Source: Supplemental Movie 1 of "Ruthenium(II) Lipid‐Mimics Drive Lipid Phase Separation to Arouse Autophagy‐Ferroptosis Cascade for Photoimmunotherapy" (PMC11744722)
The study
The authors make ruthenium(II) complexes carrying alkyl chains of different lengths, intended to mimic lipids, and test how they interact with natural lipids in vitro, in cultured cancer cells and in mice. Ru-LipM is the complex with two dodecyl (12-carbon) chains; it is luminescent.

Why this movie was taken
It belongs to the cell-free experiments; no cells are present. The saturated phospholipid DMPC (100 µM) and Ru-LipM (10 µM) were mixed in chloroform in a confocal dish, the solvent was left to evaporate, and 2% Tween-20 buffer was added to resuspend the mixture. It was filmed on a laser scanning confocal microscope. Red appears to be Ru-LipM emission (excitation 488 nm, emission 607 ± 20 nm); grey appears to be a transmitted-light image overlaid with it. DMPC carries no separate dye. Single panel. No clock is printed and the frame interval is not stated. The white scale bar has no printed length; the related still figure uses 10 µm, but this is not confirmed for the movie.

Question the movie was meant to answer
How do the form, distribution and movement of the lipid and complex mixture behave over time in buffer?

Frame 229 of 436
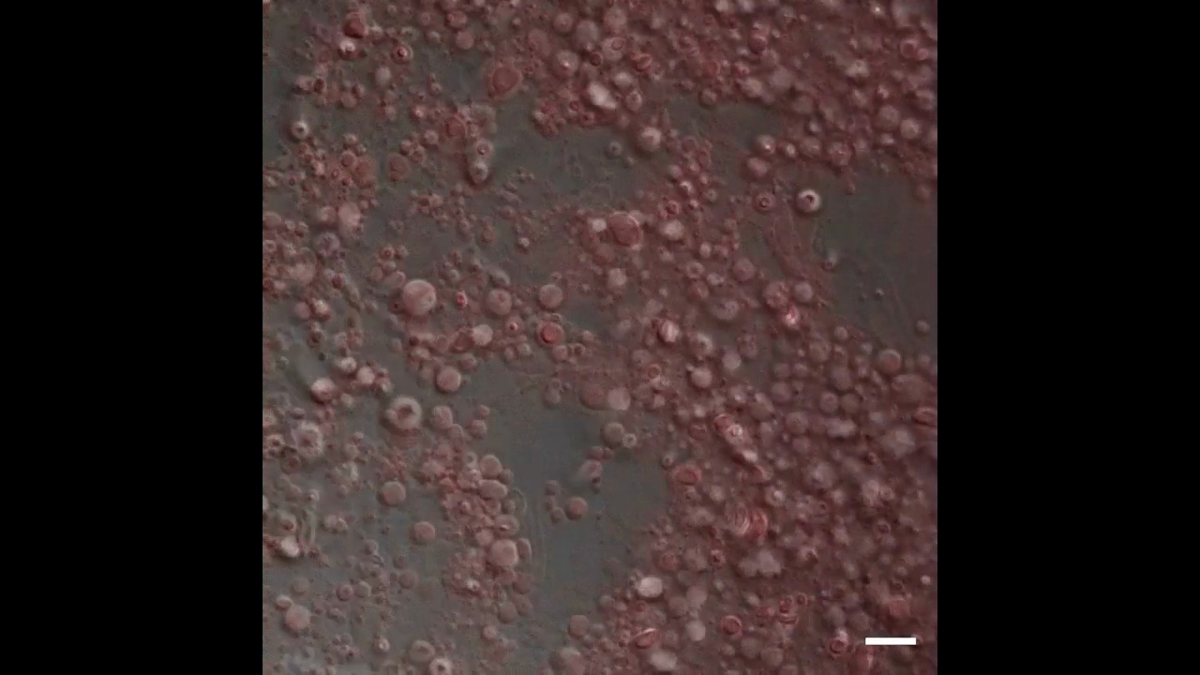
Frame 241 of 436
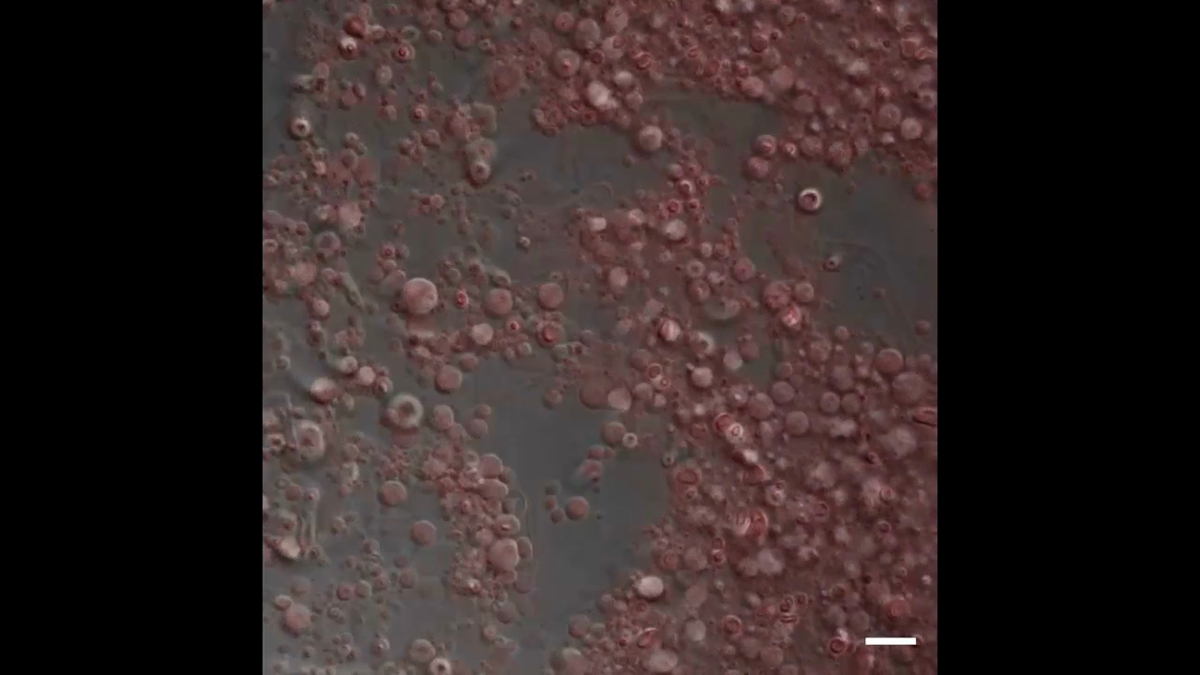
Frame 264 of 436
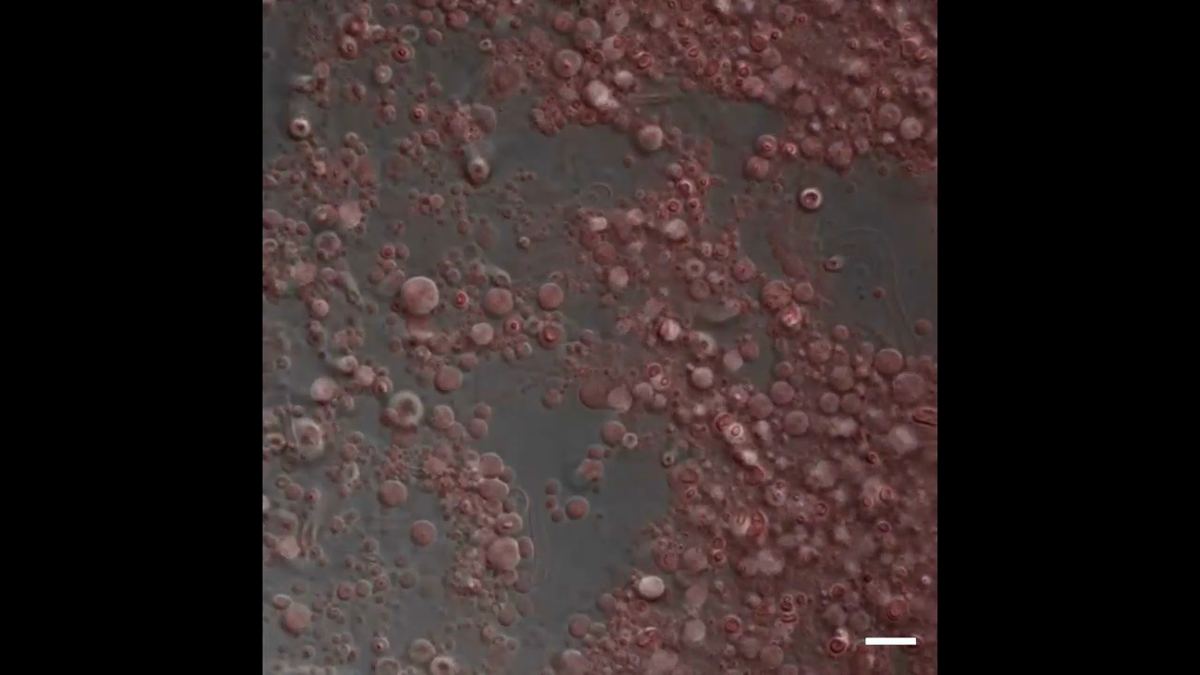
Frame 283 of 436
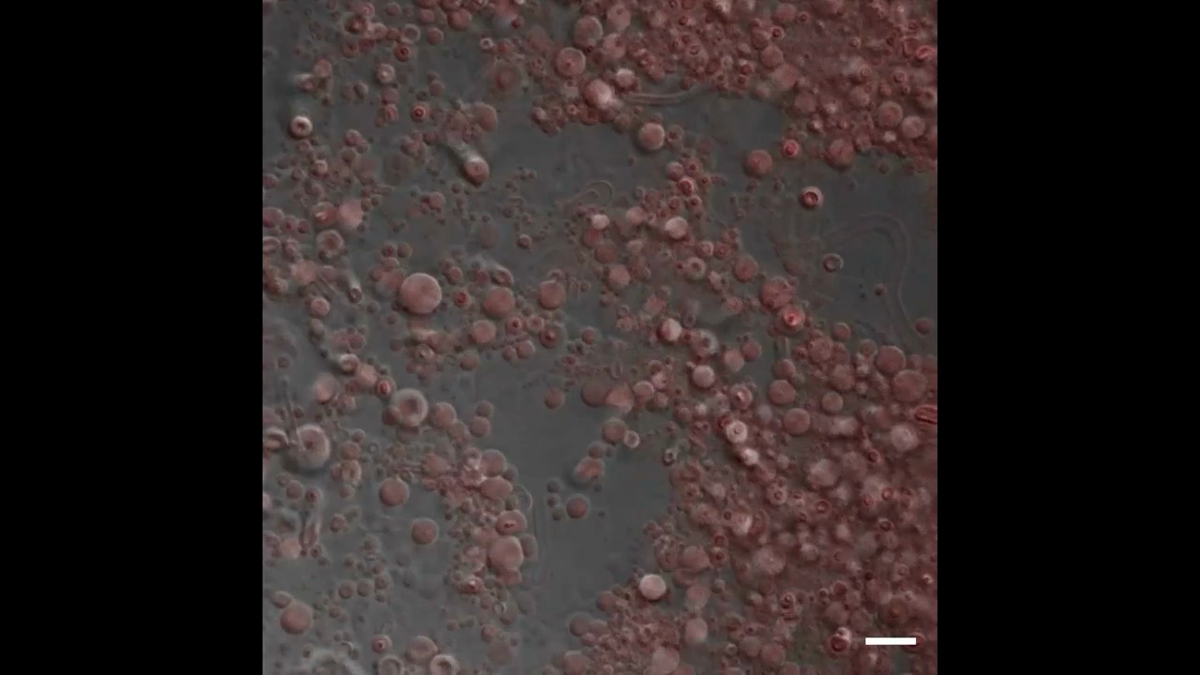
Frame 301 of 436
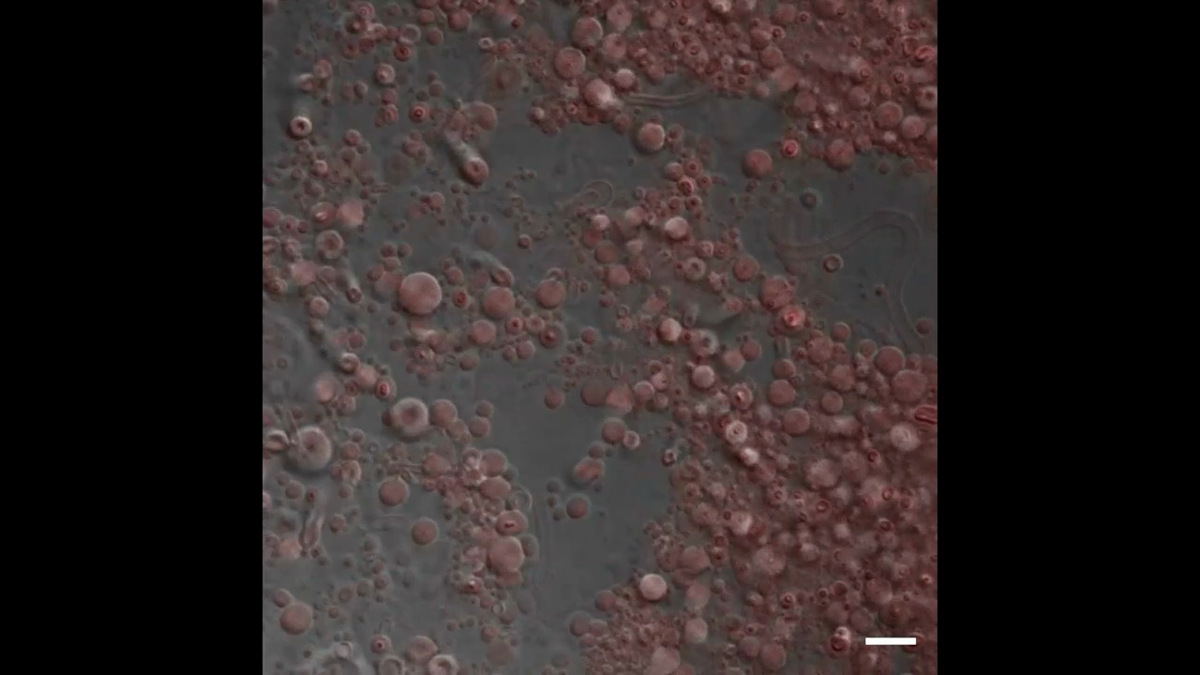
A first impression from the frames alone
The largest body keeps widening while its face stays filled with Ru-LipM emission. Seen: the body stays at one site, remains round and becomes visibly wider from 229 to 436, by roughly a third or more in diameter by eye. Its emission does not obviously pale or retreat to a rim. Inference: water entering a hollow vesicle should thin the emission per volume or leave a paler centre. An evenly emitting, growing disc fits better with lipid and complex being added, as in a multilamellar body or lipid-detergent droplet fed by others. Part of the early widening (to about 283) may come from refocusing, but growth continues after the field stops shifting.

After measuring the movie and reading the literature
Filled lipid–ruthenium balls grow with modest dimming
In one movie all nine measurable balls of lipid and a glowing ruthenium compound kept widening while their glow dimmed by only 12–28%, less than simple dilution predicts, and a two-lobed pattern in the transmitted light hints, without proof, that they are layered like onions.

The tests that would settle this cannot be run on the movie: z-stacks, raw channels, a water dye, crossed polarisers, a dye-free control. What follows is one focal plane of a compressed colour overlay.

Seen: the largest filled body widens from 16.75 px radius at frame 233 to 24.5 px at 431, including 20% after 287, when the field has settled. Body-to-body distances stay constant, so it is not zoom. All 9 of 9 bodies that could be followed are wider at 431 than at 287, by 15-26% (7 of 7 without two doubtful fits); three further bodies failed tracking. Some traces are not monotonic.

The reader's 'does not pale' needs correcting: 9 of 9 cores fade, to 0.72-0.88. The field fades 13-14% while most small bright cores do not, so bleaching and dilution cannot be separated, and fading does not track growth. Fixed dye in the largest body should have fallen to 0.58; it fell to 0.82-0.85. Emission times volume rises in 9 of 9, and emission times area in 9 of 9, though barely in three. A hollow vesicle inflating with water is unlikely; gain of luminescent material is the better account. It remains an inference, since the dye brightens with DMPC (Fig. 1D) and flattening on glass is not excluded.

Seen: in transmitted light, two bright lobes lie within 20 degrees of one axis in 11 of 13 bodies of Movie 1 and 13 of 14 of Movie 2. They peak at mid-radius, unlike a simple simulated isotropic sphere, and persist while the largest body grows. Five hollow vesicles show weaker lobes, but they are smaller, and some axes fall near the common one. Onion-like layering is my reading, about even odds; there is no fourfold term and lens effects were not modelled.

Movie 2 supports growth in 7 of 9 bodies; two barely change. Its arrowed body shrinks over ten images and disappears instead of merging abruptly. Two neighbours grow 10-17%, one 1%, and distant bodies 1-9%, so transfer is only suggested.

The paper calls these nearly uniform coacervate microdroplets, citing Triton X-100 dissolution; detergent dissolves lamellar bodies too (established knowledge). Figure 1 was viewed, supplement text read in parts, supplement pictures not. No growth measurement or lamellar discussion was found.

Surfactant onions (PMC6381169), Tween swelling of PC and myelin growth are known. New here are the measured growth with modest dimming and a reason to test the coacervate label.

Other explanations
1. Pure water inflation of a hollow vesicle, about 5%. For: hydration in buffer. Against: filled core brighter than rim in the largest body; dimming less than dilution in 9 of 9.
2. Swelling of filled bodies by water or Tween with little dye gain, about 20%. For: 9 of 9 fade; Tween-20 expands PC vesicles; dye brightness may rise with its lipid surroundings and mask dilution (Fig. 1D); area x emission gain is only 6-8% in B, E, H. Against: fade too small for the volume gain if brightness per dye is constant.
3. Isotropic coacervate droplets growing by coalescence or ripening, the paper's wording, about 12%. For: round, filled, dissolved by Triton. Against: two-lobed pattern; smooth growth of isolated C and D (imperfect fits). In Movie 2 the arrowed body shrinks 37.5 to 18 px over ten images and vanishes; neighbours d and bot grow 10-17% and p 1%, while bodies farther away also grow 1-9%, so transfer is only suggested and loss from focus is not excluded.
4. Focus shift, settling, or flattening on glass as the main cause, about 10%. For: several bodies begin bright-white and out of focus; uniform fading unrelated to growth would fit. Against: widening continues after 287 with sharp outlines in the largest body. Fixed-volume spreading cannot be excluded from one plane.
5. Display or codec scaling: explains stepwise colour changes, not radius.

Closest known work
Nearest opened: PMC6381169, confocal movies of C10E3 vesicles growing into multilamellar onions and sponge droplets by fusion; authors report no shrinking neighbours. Same: filled micrometre bodies from a lamellar former. Differs: one surfactant, temperature jump, no metal complex.
PMC9208007 (opened): Tween-20 swells POPC vesicles. Same: detergent plus PC. Differs: submicron vesicles, no film, far less Tween.
PMC10347123 (opened): multilamellar myelin tubes growing from hydrated DLPC. Differs: tubes, carbon-dot probe.
PMC7406788 (opened): alkyl-chain Ru(II) complexes forming vesicles. Differs: no DMPC/Tween film.
PMC8023706, PMC10400704: abstracts only.
Left as new: measured growth and dimming of DMPC/Ru-LipM bodies, and the two-lobed optics in bodies labelled coacervate.

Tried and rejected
Emission angular pattern as aligned dye: R-G in Movie 2 opposed the transmitted pattern, but undoing an assumed screen overlay left a weak, off-axis remnant; treated as crosstalk. In Movie 1 emission axes agreed poorly (0.43). Tracking of G, I, N, O, J, K jumped or failed. First Movie 2 fits were off-centre, replaced by edge fits. Small bright cores as bleaching control are weak: they move in and out of focus. Whole-field E gave no number. Real-time kinetics impossible: no clock, repeated frames. Not run: size-matched hollow control, lens-refraction simulation.

